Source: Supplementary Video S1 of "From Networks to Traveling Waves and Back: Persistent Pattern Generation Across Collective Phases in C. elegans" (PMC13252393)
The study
The authors place about 20,000 synchronized Day 1 adult C. elegans in a concentrated droplet at the left edge of a rectangular E. coli OP50 lawn (about 110 × 30 mm) on no-peptone agar, film the population, and compare it with an agent-based model. Strains are N2 (lab reference) and DA609 (npr-1 null, more strongly aggregating); which one is shown here is not stated.

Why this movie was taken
It gives a close view of worms on the food lawn. Single panel, bright-field, no fluorescence; worms appear dark. The small red marks are not a biological signal: the authors placed them by hand at chosen points before playback, as position references. Experiments were imaged at 20°C, one frame per 10 s, with a field of about 68 × 51 mm; the playback interval and any cropping of this file are not stated, and no clock or scale bar is visible in the frames supplied.

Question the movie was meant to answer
How do the worms occupy the food lawn over time, and what happens at the marked positions?

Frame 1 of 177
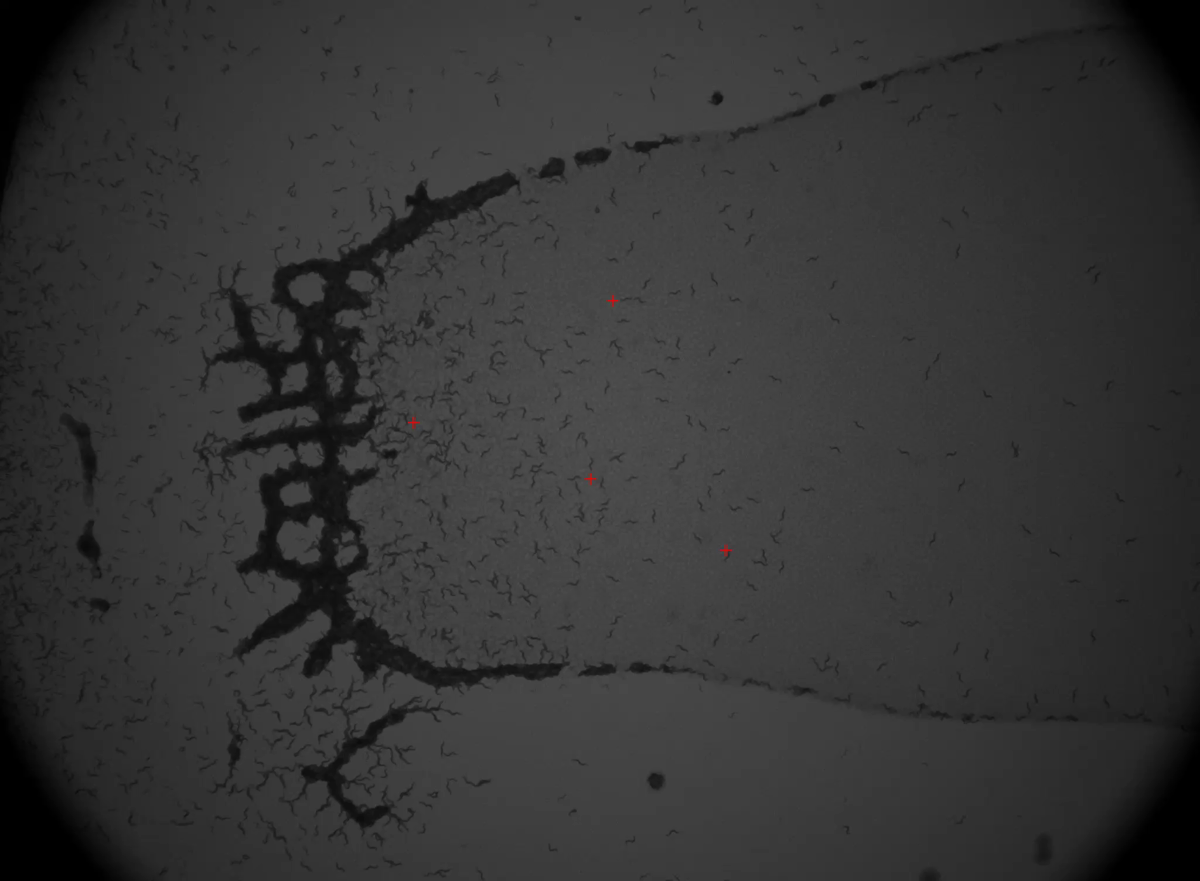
The system is a population of adult *C. elegans* entering a bacterial lawn that is both food and an oxygen sink. From other work, worms slow down on food and turn back at its edge, and bacteria, often thickest at a lawn border, lower the local oxygen. Oxygen-sensing neurons such as URX act through the RMG hub to drive aggregation and bordering. The NPR-1 receptor damps this circuit in N2, and its loss in DA609 makes worms cluster. As worms eat, they deplete the food that holds them, so the experiment asks whether they spread individually or move as a group, and what happens at the marked sites.

The population has already sorted itself into phases. Many worms have packed into a branching, looped network at the lawn's near end, and dense strands continue along both side borders, breaking into small clumps farther on. Inside the lawn, separate worms are most numerous beside the network and thin out toward the far end, so scouts are well ahead of the mass. Many others remain off food behind it, including a branched cluster outside one corner. The marks sit among dispersed worms, with no large aggregate at any of them yet. Clustering this strong does not point to *npr-1*: when thousands of worms meet a lawn, N2 also packs into porous aggregates [PMC7202895]. The strain stays open.

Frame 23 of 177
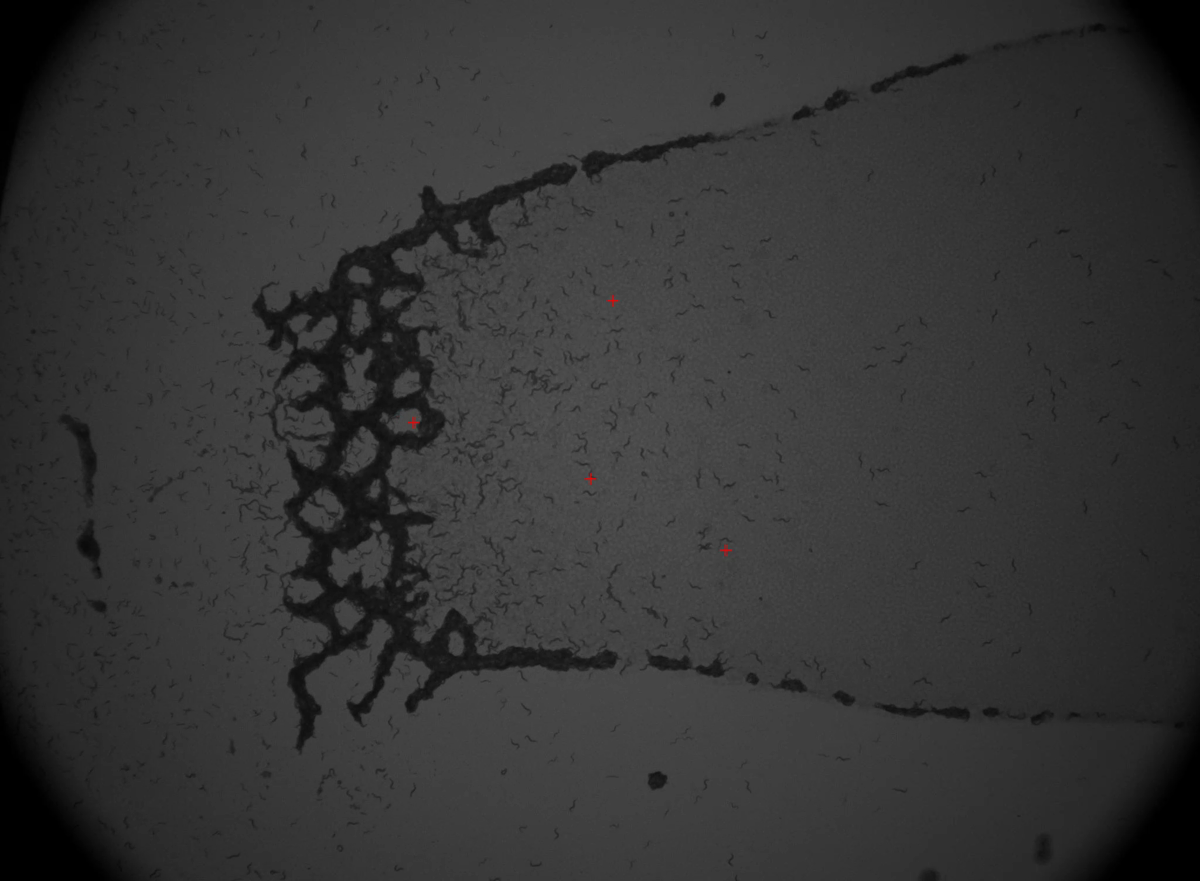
The aggregate is now moving into the lawn as a connected group, rebuilding itself as it goes. Worms at its front extend short fingers into the scouts' zone, and these join into loops, so the front has advanced three to four body lengths. The rear spurs shorten or merge, and some rear loops thin to loose chains of worms, suggesting that animals are leaving that side. At the nearest mark, the packed front first comes up against the site, then two arms grow past it and meet ahead, enclosing it in a pore by about frame 17. The agar there turns smoother and lighter as the pore closes, probably because bacteria have been eaten. The other three marks still have only scattered worms.

Worms are also being recruited: the off-food crowd thins, the branched cluster outside the lawn's near corner dissolves, and both border strands thicken and gain clumps farther out. Arrivals probably add mass, since the packed area grows, while food depletion loosens the rear; recruitment could explain part of the advance.

The dark bodies farthest behind the lawn stay unchanged, so they are probably immobile worms or remains of the loading droplet.

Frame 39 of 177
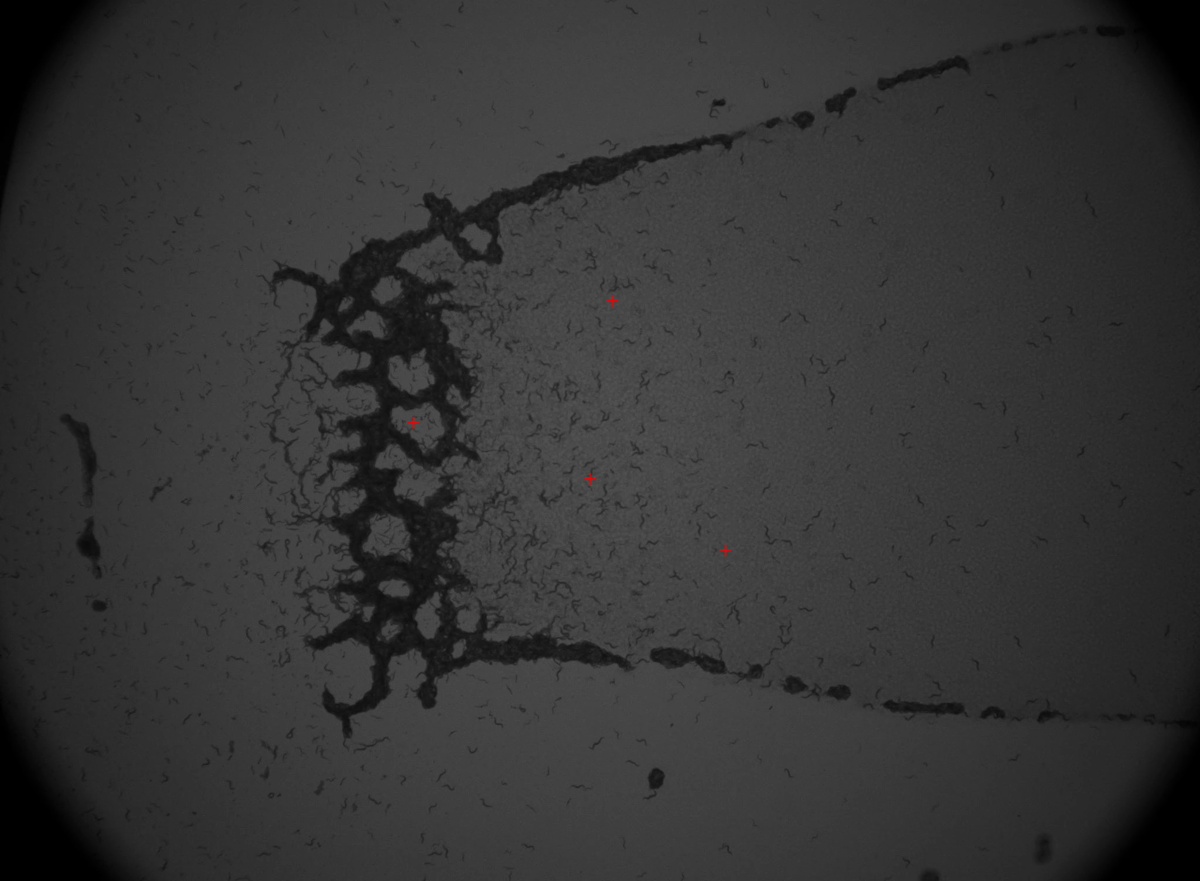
The aggregate is now travelling as a band: worms leave its rear while others pack onto its front. At the back, closed loops open into backward-pointing spurs, then fray into thin chains and single worms, and the long spurs at the lawn's near corner shorten. The front moves forward by about two body lengths and thickens most toward one side, while the packed area hardly changes, so the network shifts without simply growing. This weakens recruitment alone as the explanation. Rear worms probably speed up as food runs down, then slow and join neighbours where bacteria remain. The ground inside the pores and behind the band is smoother and lighter than the grainy lawn ahead, as grazing would leave it, though individual paths cannot be followed.

The loop at the nearest mark widens as its leading wall advances, leaving that site deeper within the band but still in an open space that single worms cross. The other three marks still have dispersed worms, somewhat denser near the middle two. Border strands persist, and one gap closes, so edge-holding continues alongside the advance. One off-food clump loosens, suggesting it contained live worms.

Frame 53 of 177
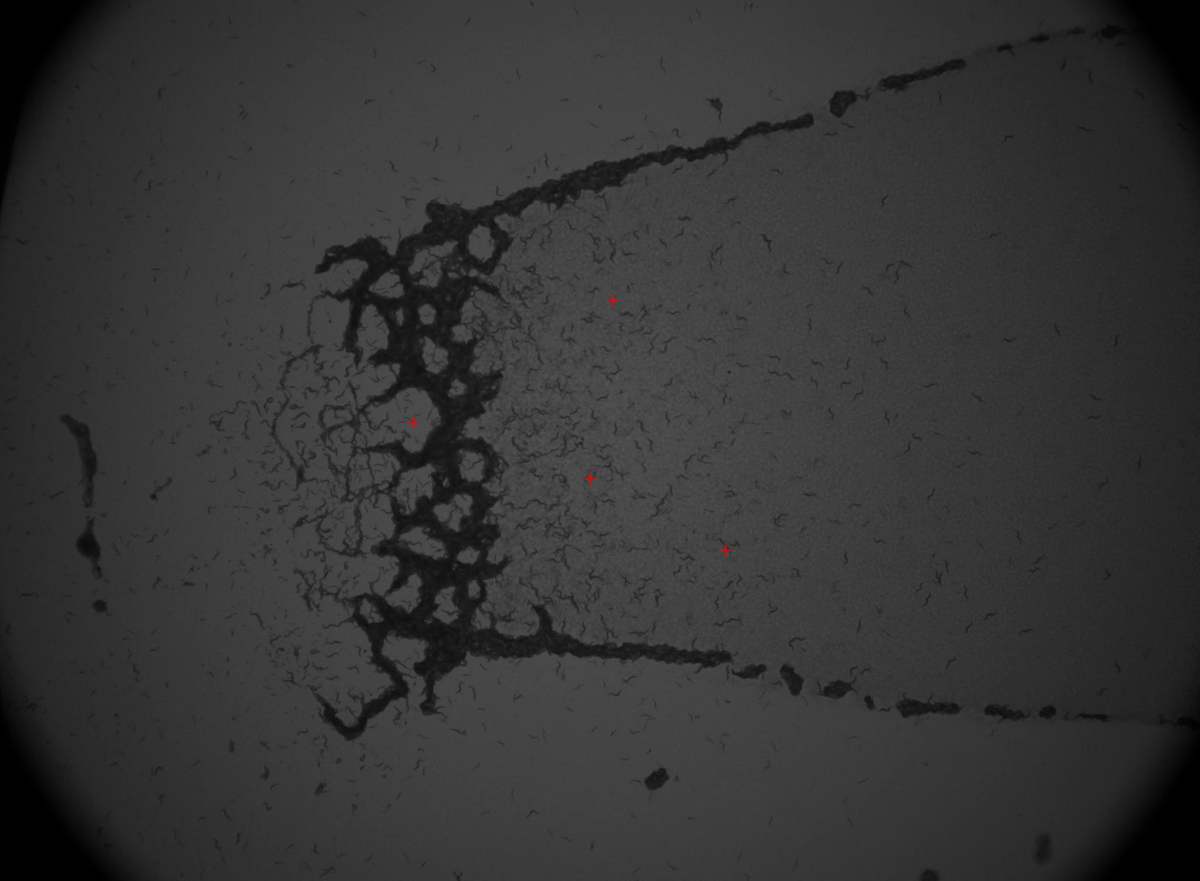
The band keeps advancing and becomes narrower through its middle, because its rear dissolves faster than its front extends. Worms at the front close new small loops and move forward by roughly another body length or two. Behind them, the rear walls of older loops thin and break into a broad zone of fine chains and single worms. This further supports travel by turnover, with food depletion the probable driver, although local oxygen or CO2 could contribute.

The nearest mark completes a passage through the band: its enclosing loop shrinks, then loses its rear wall, leaving the site in an open bay on the trailing side. The other three marks still have only dispersed worms.

The corners lag behind the middle, probably because worms held at the lawn edge anchor the spurs there. Border worms also link outlying clumps into longer continuous strands and send one short finger inward, so some animals may be advancing along the edge.

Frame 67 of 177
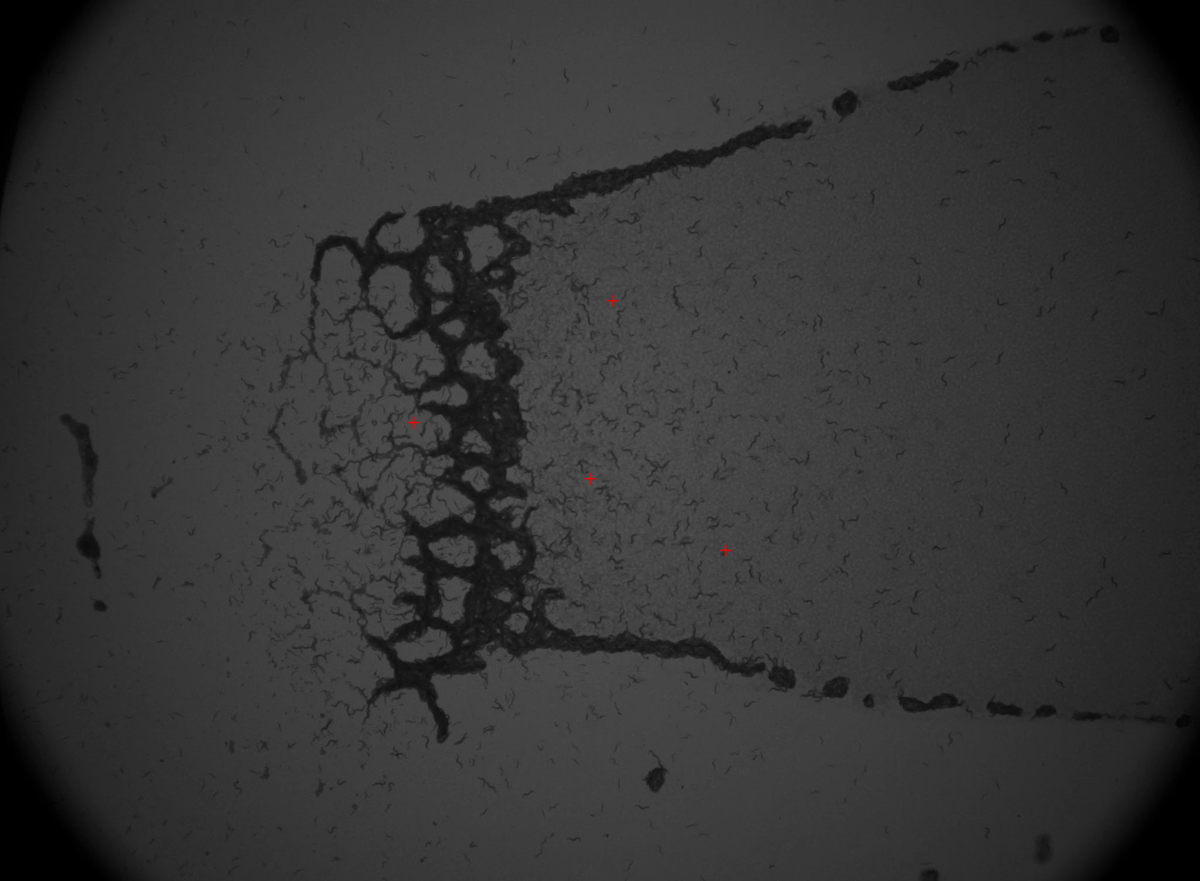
The band keeps travelling by turnover, and its loops now show the sequence from front to back. Worms pack the leading wall into a straighter, thicker front with small pores, while trailing loops have wider openings and thinner walls, then break into spurs and chains. The front gains roughly another one or two body lengths, probably because worms slow and join neighbours where food remains and leave where it is depleted.

Worms at one lagging corner abandon its long spur, which first curls and then frays away; at the other, loops open into thin arches. Edge anchoring there is therefore temporary at best.

The front also meets the finger from the nearby border strand and closes small loops around its base, so edge worms can join the advance.

The nearest mark is now among fine chains just behind the band. Many worms linger in this trailing zone, so departure is not immediate dispersal. The other marks still have only scattered worms, though the front is closing on the middle two.

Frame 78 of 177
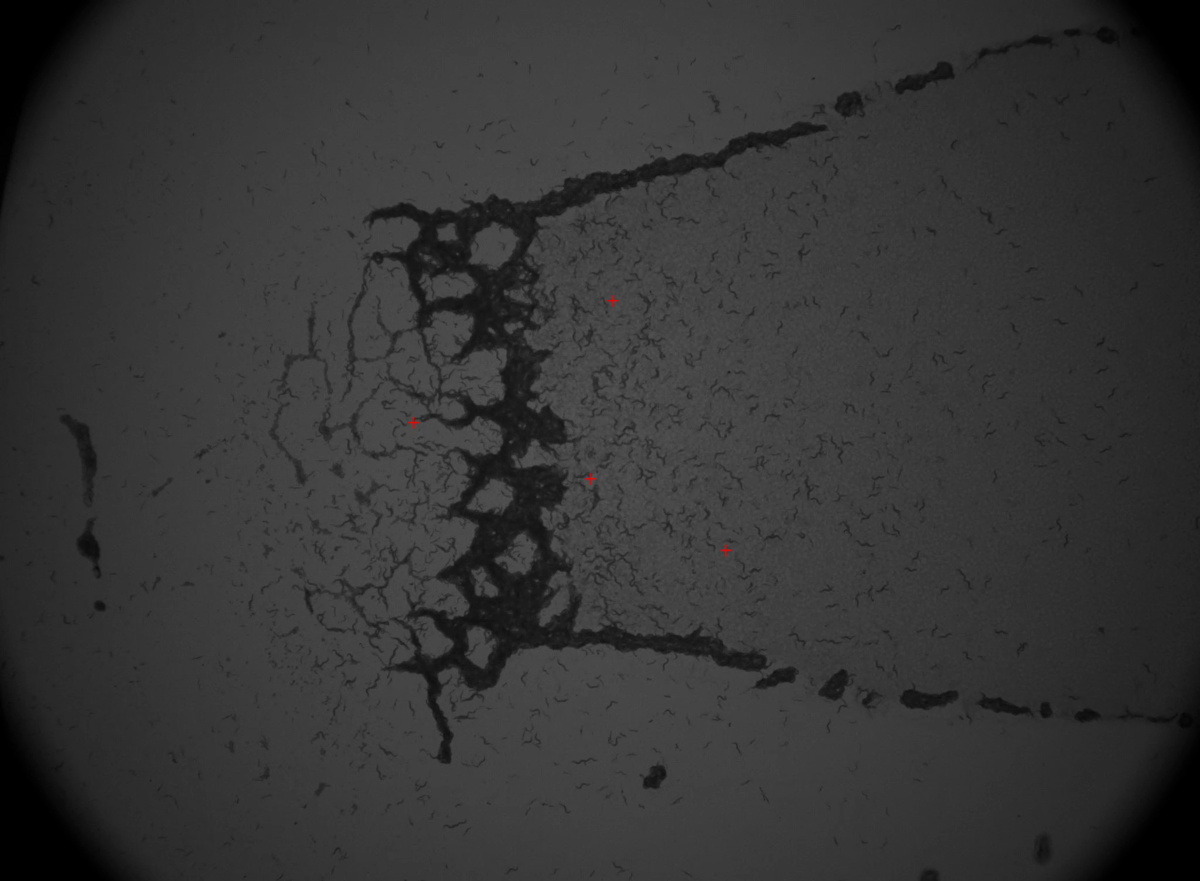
The band keeps travelling by turnover, but worms now leave its rear faster than the front rebuilds, so its middle narrows to little more than a single thick wall in places. The straight, finely pored front was temporary: small pores merge or close into fewer, larger openings, and worms pack blunt lobes ahead of the wall. The front gains about two body lengths near the middle and less toward one side. This unevenness may reflect local differences in food or in how many scouts the front meets; scouts are touching in short chains just ahead of it.

At one rear corner, worms open the remaining arches quickly, leaving long thin strands. At the other, a spur persists and thins outward. The outermost trailing strands now hold still and look paler and smoother than worms, so they are probably material left along former rear walls, such as eggs or debris, more than chains of living animals. Single worms still crawl among them.

One middle mark now lies about a body length or two ahead of a lobe, among increasingly dense scouts. The other middle mark and the farthest remain among dispersed worms, while the nearest falls farther behind the band.

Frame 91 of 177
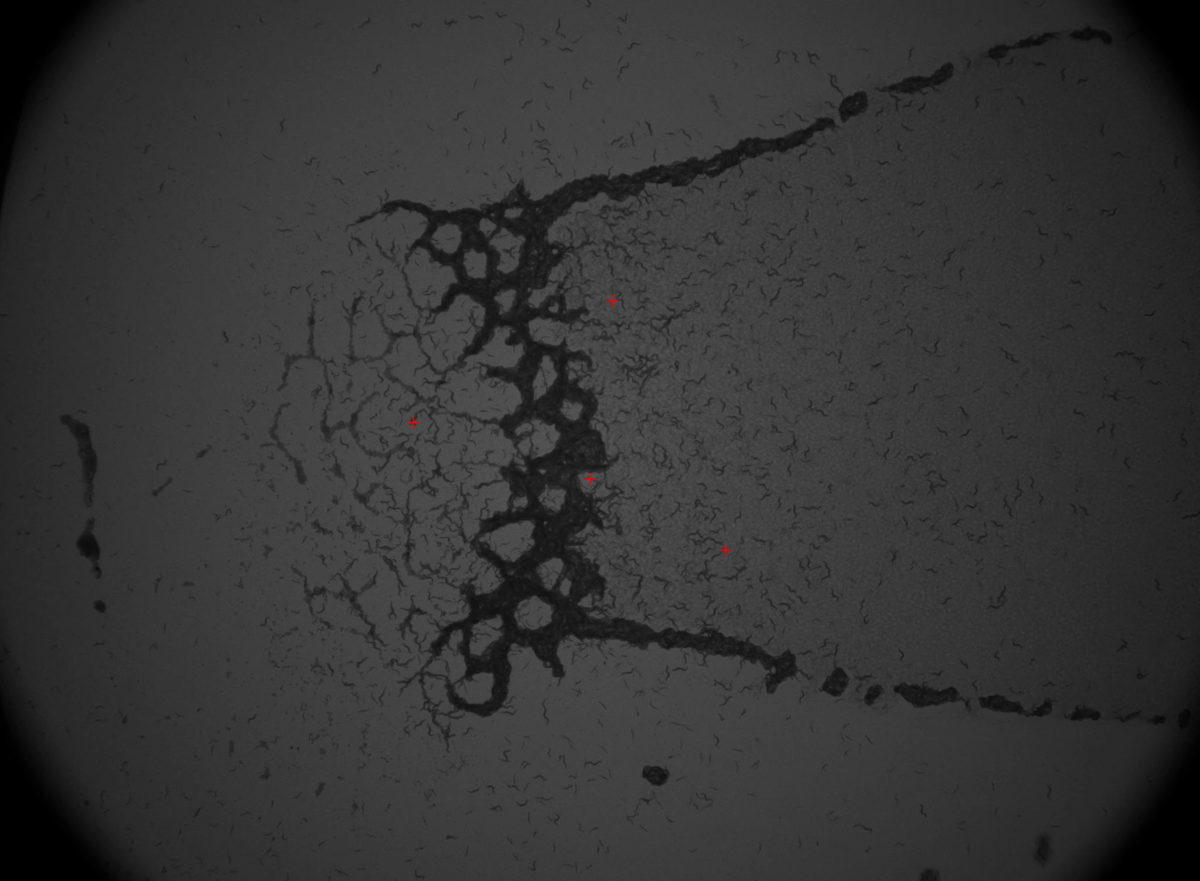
The band keeps travelling by turnover, and its middle recovers its looped structure: worms at the front throw out fingers that meet and close new pores, turning the narrow wall into a chain of small loops. Its narrowest places widen again mainly because worms spread around openings: the packed area stays about the same, so arrivals only match departures. The front gains roughly two body lengths, while rear walls open into spurs and fine chains.

Worms reach the nearer middle mark early in the interval, then pack around it, leaving the site in a small gap at the leading edge. The other middle mark is now a body length or two ahead of new fingers, and scouts form a loose knot nearby, perhaps a seed the front will absorb. The farthest mark still has dispersed worms.

At one rear corner, the long spur finally frays away, but the adjoining loop persists as a thick ring lagging behind. Probably contact among worms helps hold it together after food there declines, although remaining bacteria could do the same.

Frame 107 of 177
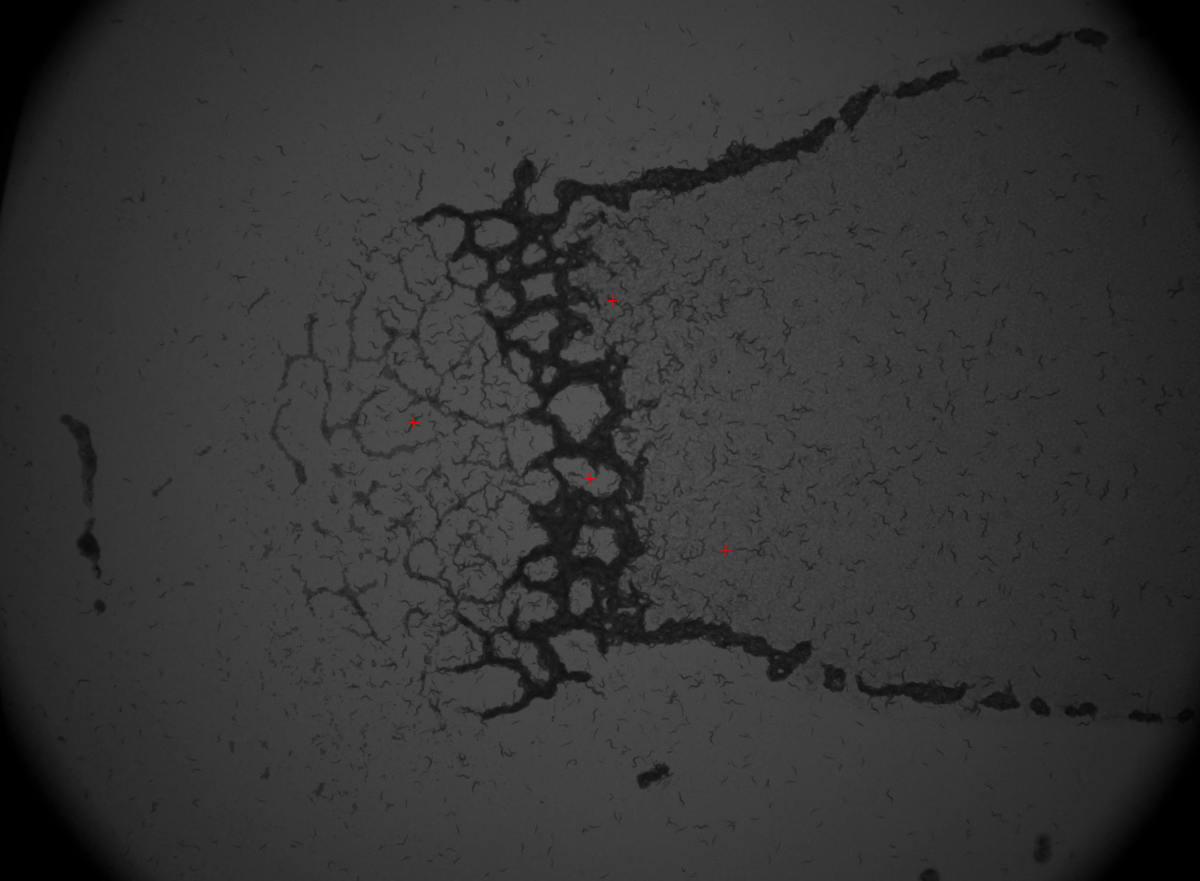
The band keeps travelling by turnover and is now largely a ladder of loops, with solid wall only between neighbouring openings. Worms advance the front by about two body lengths while rear walls fray into chains and single worms. Farther back, pale arcs and faint loops stay in place from frame to frame, so there the worms have mostly moved on and left material along the old walls.

The nearer middle mark shows how a pore forms: worms enclose the site, its front opens into a bay, and flanking lobes then extend past it and meet, sealing a new leading wall. The ground at the site turns lighter and loses its grain as the leading edge closes around it, well before the final seal. Pores are thus probably openings over ground already grazed by worms at the front, which then gives them little reason to pack there; local oxygen or chance contacts could also shape them.

The other middle mark still lies about a body length ahead of fingers, and the farthest has scattered worms. The nearby scout knot disperses rather than growing, which weakens my suggestion that it was a seed.

The thick rear ring soon opens and thins into arches, so contact among worms only delays departure. At the opposite corner, worms form a blunt knob outside the lawn, and a notch separates it from the border strand.

